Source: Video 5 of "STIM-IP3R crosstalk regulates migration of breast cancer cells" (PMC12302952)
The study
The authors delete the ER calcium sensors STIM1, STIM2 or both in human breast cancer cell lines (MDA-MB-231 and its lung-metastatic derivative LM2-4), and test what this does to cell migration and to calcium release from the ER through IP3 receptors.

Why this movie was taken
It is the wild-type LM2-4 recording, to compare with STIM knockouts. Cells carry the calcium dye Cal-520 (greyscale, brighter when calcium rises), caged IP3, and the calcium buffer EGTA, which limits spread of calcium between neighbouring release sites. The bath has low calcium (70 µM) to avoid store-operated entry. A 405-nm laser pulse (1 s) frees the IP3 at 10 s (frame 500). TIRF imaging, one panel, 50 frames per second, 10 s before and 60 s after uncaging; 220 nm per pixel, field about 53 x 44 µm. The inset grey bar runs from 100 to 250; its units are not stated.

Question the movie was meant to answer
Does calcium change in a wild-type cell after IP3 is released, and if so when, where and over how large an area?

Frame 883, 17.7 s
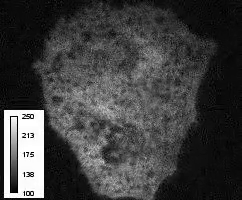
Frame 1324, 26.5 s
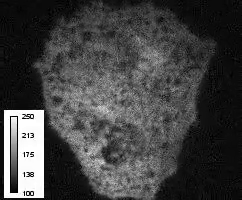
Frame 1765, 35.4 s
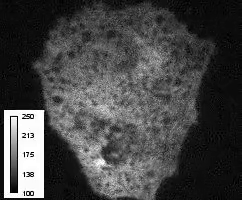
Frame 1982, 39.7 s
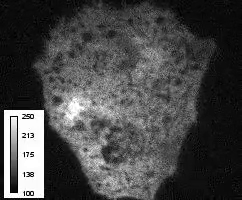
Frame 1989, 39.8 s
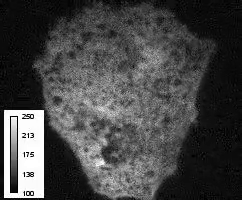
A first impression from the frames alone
Slow front-free calcium rise levels off and is held for about 30 s. Seen: footprint brightness climbs from the pulse to nearly 30% above its earlier level by about 40 s, stays nearly flat, and is still about 26% up at 70 s, with no travelling front. Known: EGTA should buffer bulk calcium and SERCA should remove it. Inference: a plateau under these conditions needs a sustained source, such as diffuse release through unclustered IP3 receptors, small entry from the 70 µM bath, or gradual loading of EGTA and dye. A flash effect on the dye or a slight approach of the membrane to the glass could mimic part of it.

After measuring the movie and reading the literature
Slow calcium rise, then plateau, after IP3 release
In the one wild-type LM2-4 cell filmed, calcium dye brightness climbs for about 29 seconds after IP3 release and then stays about a third above its start, a response that the paper itself plots.

The tests that would settle the cause are missing. These movies include no IP3 receptor blocker, no flash without caged IP3, no calcium-free bath, no inert dye and no ER sensor. What follows confirms an observation; its mechanism stays inferred.

In this one wild-type LM2-4 cell the first reader was right about the pixels. Brightness climbed from the pulse to about 39 s (38-40 s), then changed by only -0.05% per second, keeping 92% of its peak rise to the end. Raw values are +29% at 47 s and +27% at the end. All 149 blocks rose. Timing showed no gradient, and the same test recovered injected straight fronts up to 20 um/s but not 50, so "no front" holds only for slower ones. Background, position, fine structure and cell area were steady. The rise was somewhat larger near the edge, so a minor membrane effect cannot be ruled out. An immediate additive step of 4%, about 13% of the late rise, is probably a flash effect.

The hold is not general. Among five other movies, the three LM2-4 knockouts climb clearly, but only the double knockout holds flat. In two MDA-MB-231 movies the flash step is as large as the late rise, and brightness falls back. The paper's average wild-type LM2-4 trace is still rising at 60 s.

The inference that a plateau needs a sustained source is partly supported. Puffs continue through it, and injected puffs were recovered late as well as early, so IP3 receptors are still active in this cell. Release roughly balanced by removal is the best account, about 70%. But buffering also slows recovery, and puff calcium accumulates, so neither continued diffuse release nor its share is shown. I withdraw my earlier argument from S1KO and S2KO: late in those movies the detector missed most injected puffs, and a corrected threshold found fewer events, not none. S1KO and dKO cells, which lack store-operated entry, also stay elevated; that shows entry is unnecessary there, but does not test the wild type.

The paper plots this response in Figs. 5H, 5K and S5G and the same assay in Fig. 6. Lock and Parker, opened, described sustained diffuse release before. What remains is one knee time in one cell. The finding is real, ordinary and already in print.

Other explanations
1. Calcium released mostly early and cleared slowly because of buffering: about 15%. For: without EGTA the Fig. 4C response peaks about 10 s after the flash and decays (different optics). Against: near-linear rise for 29 s, puffs continuing.
2. Puff calcium accumulating in the bulk, instead of diffuse release: not separable here; a version of the best explanation, about 15% as the main source. For: puffs persist in this cell. My first argument against it, that puffs nearly stop in S1KO and S2KO while calcium stays up, FAILED its control: late in those movies the detector found only 10 of 120 and 4 of 120 injected puffs. Thresholding on starting brightness recovered 120 and 105 of 120, and still found 1.7 and 2.3 events/s (down from 2.7 and 5.6; not noise-corrected). The authors report a decline (Fig. 5L); I cannot confirm a stop.
3. Entry from the 70 uM bath: about 5%. Against: S1KO and dKO, which lack store-operated entry (Fig. S5B), also stay elevated (2 of 2 movies). This shows entry is not required there; it does not test the wild type, whose entry is the largest.
4. Flash effect on dye or autofluorescence: explains about 13% of the late rise, under 1% for the slow climb. The no-ci-IP3 trace shows a small step, then falls.
5. Focus or membrane approach: about 2%. Structure, area and position stable; the larger rise near the edge leaves a small contribution possible.
6. Display scaling or bleaching: background flat; bleaching would lower the plateau.

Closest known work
Nearest: PMC12302952 (source, opened), which plots the same rise. Next: PMC7253181 (Lock and Parker 2020, opened): caged IP3 in HEK cells, TIRF, sustained diffuse release, small slow responses with puffs through the prolonged rise, EGTA-loaded test, zero-calcium bath; differs in cell type and in that larger responses lose puffs before the peak. PMC8578705 (quantal release, opening passages opened): release at low IP3 slows or stops through receptor inactivation, a possible but untested account of the knee; no TIRF plateau in what I read. PMC8302619 (KRAP): search abstract only. Left as new: only the measured knee time in one cell.

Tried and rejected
Withdrawn: puffs almost stopping in S1KO and S2KO (detector failed injection control). Withdrawn: 5 of 5 movies repeating the finding; narrowed to 3 of 5 for a climb, 1 of 5 for a flat hold. Straight front below about 20 um/s along y rejected with a working positive control. Focus, drift, spreading rejected as main cause. Background change rejected. Flash step: real, about 13% of the late rise. Puff spikes in the mean: under 0.5% of baseline; lower-quartile block trace still x1.30. Script a check returned no output and was rewritten.

